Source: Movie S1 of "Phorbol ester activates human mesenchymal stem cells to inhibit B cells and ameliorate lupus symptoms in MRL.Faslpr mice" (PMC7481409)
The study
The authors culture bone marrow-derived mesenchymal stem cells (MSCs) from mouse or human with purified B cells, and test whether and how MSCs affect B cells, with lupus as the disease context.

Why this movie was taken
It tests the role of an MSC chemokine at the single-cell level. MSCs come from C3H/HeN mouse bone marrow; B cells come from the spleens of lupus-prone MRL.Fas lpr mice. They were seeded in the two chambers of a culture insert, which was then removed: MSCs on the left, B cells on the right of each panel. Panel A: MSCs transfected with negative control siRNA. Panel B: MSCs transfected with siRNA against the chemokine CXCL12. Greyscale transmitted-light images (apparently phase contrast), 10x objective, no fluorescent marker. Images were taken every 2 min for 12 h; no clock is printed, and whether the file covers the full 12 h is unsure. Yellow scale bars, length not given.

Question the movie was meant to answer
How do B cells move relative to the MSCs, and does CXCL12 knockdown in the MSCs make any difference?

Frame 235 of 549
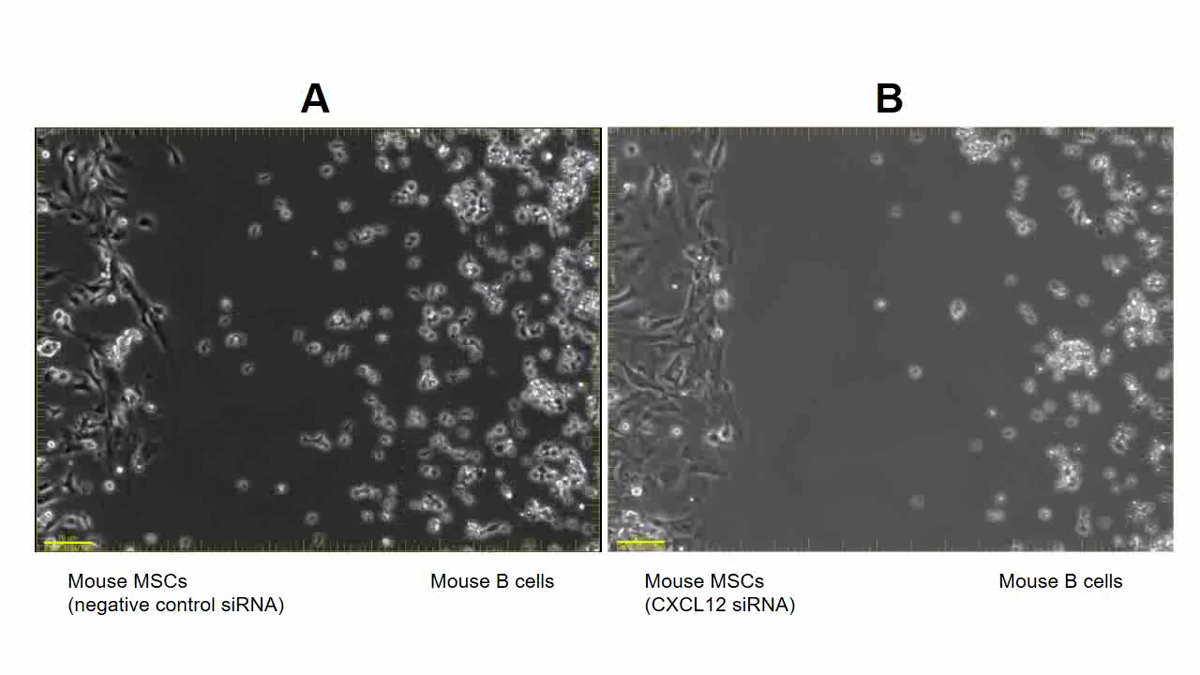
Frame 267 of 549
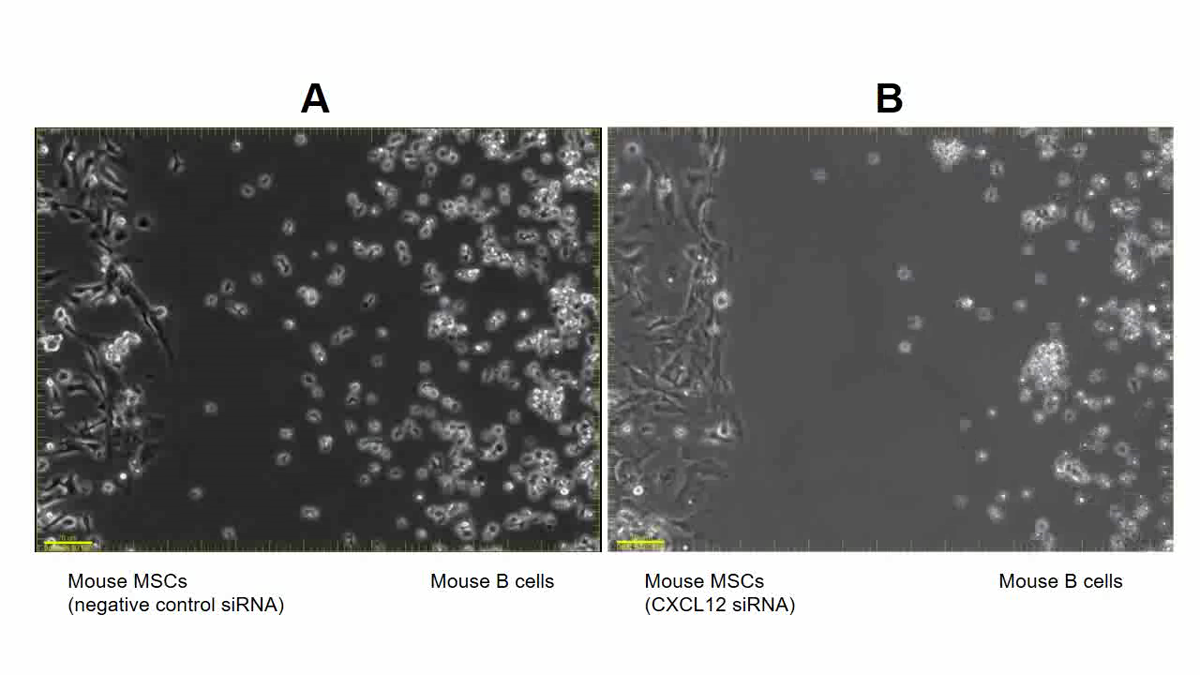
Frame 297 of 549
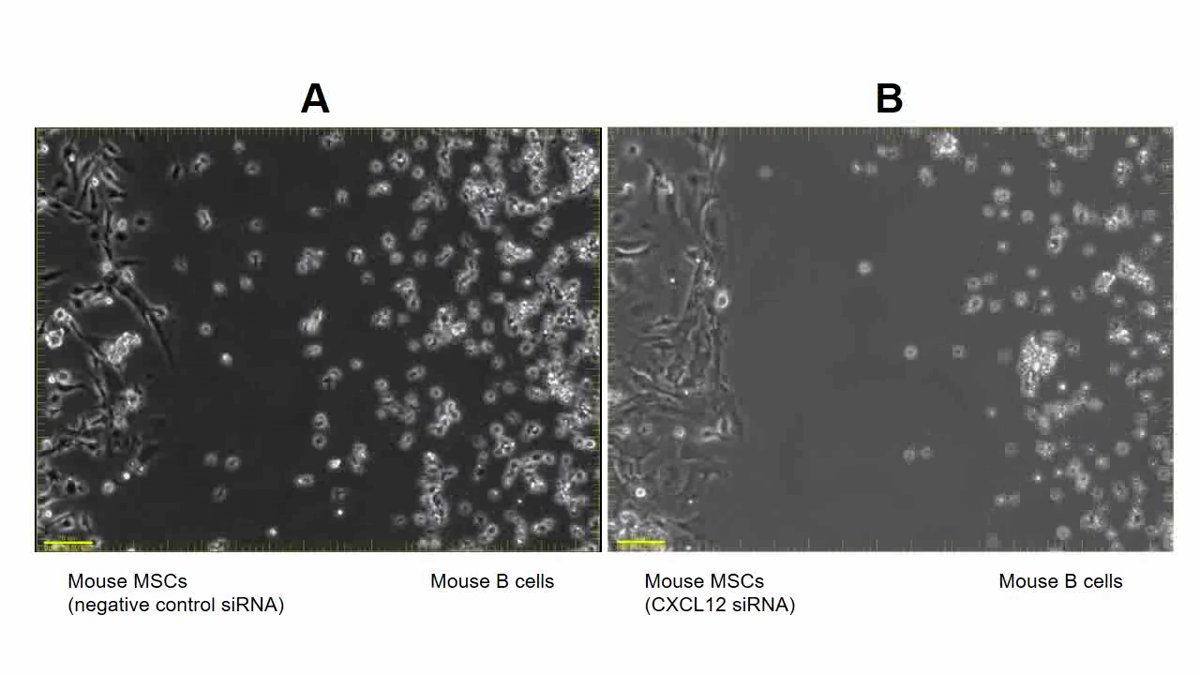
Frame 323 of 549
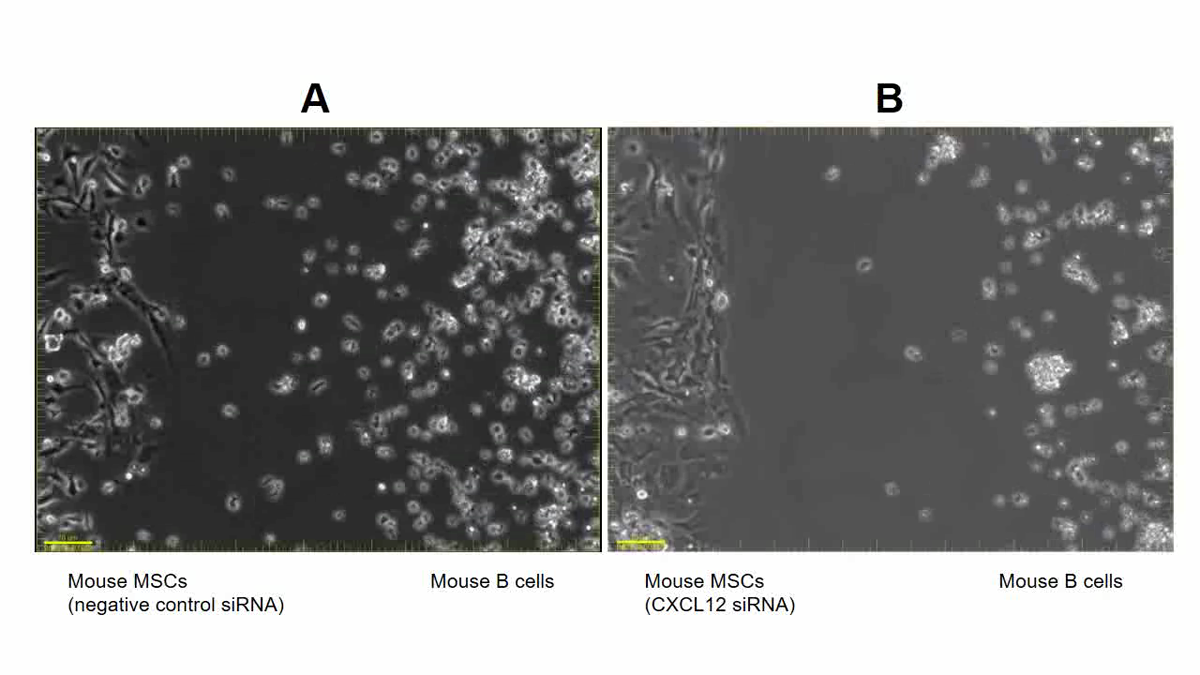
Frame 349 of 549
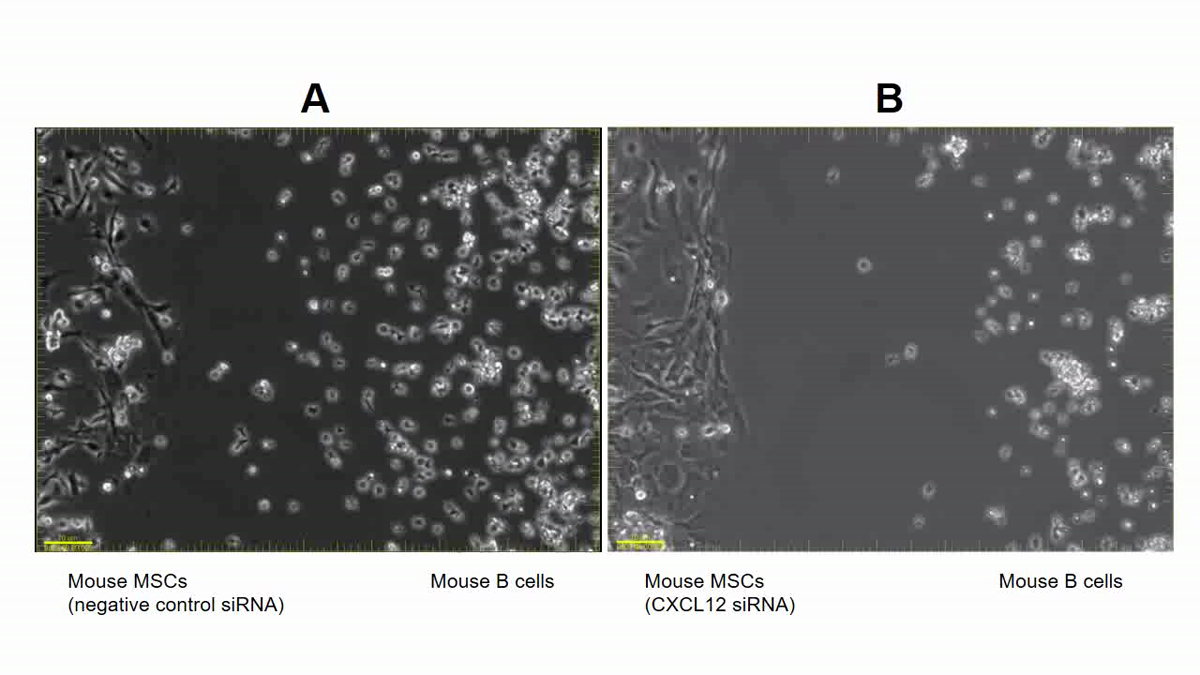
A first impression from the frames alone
Leaders in both cultures stop or turn at a stand-off distance, leaving a sparse strip beside the MSCs. Most leaders in both cultures stop, hover or turn along the front short of the stroma. Beside control MSCs the leading edge looks nearly stationary from the middle of the recording, although cells keep filling in behind it. Beside silenced MSCs the late runner and the upper foremost cell also hold a short way off the front. A simple rising attractant should bring more cells into contact. Possible causes are CXCR4 desensitisation, a chemokine stop signal at high concentration, an inhibitory MSC product, a different surface where the insert wall stood, or simply too little time. A few control cells do cross, so the strip is not an absolute barrier.

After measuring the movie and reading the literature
Sparse strip beside stromal cells slowly fills in
In one control culture the nearly empty strip between B cells and stromal cells slowly fills while the B cells keep moving, which looks more like a thin advancing front than cells stopping at a set distance, though the cause was not tested.

The controls that would settle the cause are absent: no MSC-free insert, receptor blockade or second control dish was filmed. What follows describes one dish, S1 panel A.

A strip beside the control MSCs holds few B cells. The first reader suspected that leaders stop or turn at a stand-off distance. The strip is there, but the measurements do not support a stopping rule.

The movie needs care. Panel A opens on three frames of its own final state, images are held for about six frames, and comparison with Fig. 2G suggests panel A covers about 6 to 12 h (inferred).

The strip fills, unevenly. Density at 30-60 um rises from 0 to 1.6 cells per 10^4 um2, and the tenth-nearest cell comes from about 300 to 110 um. In mid-movie the foremost cells stall and step back, from 118 to about 160 um, before advancing again; the 60-90 um bin is nearly flat in the second half.

Cells near the MSCs do not slow or pause more than cells further out. Drift toward the MSCs is weak, clear in four of seven distance bins beyond 30 um, and not shown within 60 um.

Walkers built from this panel's own distant steps, with drift and a capturing edge, give 5.1 [2.5-7.7] cells within 60 um at the end against 4.9 observed, and match the edge in 9 of 10 time blocks from image 5 but miss 4 of 5 from image 44. A drift-free, reflecting version also fits the near count but not the far one. So capture at the MSC edge, or a bias that fades nearby, remains open. Three of fifteen close tracks ended at the edge; bright cells on the layer hardly increase.

The best case for avoidance is that 16 of 40 approaching steps within 60 um reverse, against 19% at 60-120 um. This rests on 18 tracks and bins chosen afterwards, and does not differ clearly from 120-260 um.

Beside silenced MSCs too few cells arrive to test; one runner turns back. In S2 human B cells reach the control front by eye.

The paper counts mid-gap cells; its box leaves out the strip its photographs show. Weakly biased lymphocyte walks are known from T cells (PMC8033042). I judge this mostly ordinary: a thin front still filling, with a weak short-range effect not excluded.

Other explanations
1. Stop, turn or repulsion near the MSCs (high-CXCL12 stop signal, CXCR4 desensitisation, inhibitory product), about 12%. For: of steps already approaching at over 1 um/min, 40% (16 of 40, 18 tracks) reverse next at 4-60 um versus 19% at 60-120 um, difference 0.21 [0.05, 0.39]; the continued approach is lower by 1.44 [0.28, 2.93] um/min. Mid-movie stall; drift not shown within 60 um. Against: versus 120-260 um the differences include zero (0.12 [-0.04, 0.28]; -0.64 [-2.02, 0.42]); bins were chosen after looking; speed is not lower; the strip fills. The 4-60 um bin mixes stand-off with plain contact.
2. Contact or capture at the MSC edge, about 13% as the main cause. For: 3 of 15 close tracks ended at the edge. Against: 10 of 15 were between or lost; bright cells on the layer do not accumulate; cells among MSCs cannot be followed in phase contrast.
3. Different surface where the insert wall stood, about 5%. Against: panel A cells cross the gap with no sharp boundary or speed change. Untested without an MSC-free insert.
4. Artefact. Held frames and codec cannot make the strip. The end-state poster at the start can hide the filling. Clumps are undercounted, and the automatic MSC edge sometimes includes resting B cells, which lowers near counts.

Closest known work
Nearest opened outside paper: PMC8033042 (passages read): human T cells in a CCL19 gradient, tracked live under agarose, make a biased random walk that is largely chemokinetic. Same: weakly directed lymphocyte motion in a chemokine setting. Different: T cells, CCL19, no stroma; our gradient is not measured. Left as new: only the filling curve and near-edge track statistics for one B cell/MSC dish. PMC7481409 (source, opened): same dishes, mid-gap counts only. PMC8566942, PMC4916421, PMC6967738, PMC3849145: not opened, abstracts' openings only; CXCL12/CXCR4 in lupus mice or B-lineage cells, no stand-off strip mentioned there. CXCL12 fugetaxis is recalled from memory; two searches returned no matching CXCL12 paper.

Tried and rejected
Stationary edge: rejected over the whole movie, kept for the foremost few cells mid-movie. Slowing or pausing near MSCs: not found in panel A. The tracker does register immobility: 0.68 pausing and 0.51 um/min at 4-30 um in panel B, though many of those are MSC-edge detections, so this is a weak control. Drift with a reflecting edge: overpredicts (10th-nearest inside the range in 6 of 10 blocks from image 5). No drift with capture: underpredicts (2.2 [0.7-4.1] within 60 um vs 4.9). My earlier statement that loss at the edge is needed is withdrawn, because no drift plus reflection also fits the near count. First MSC mask swallowed B cells and was replaced; the first 0-30 um density included MSC area and was redone from 4 um. First clock crop missed the clock. Not run: a hand-drawn MSC edge, and a null built from another dish.

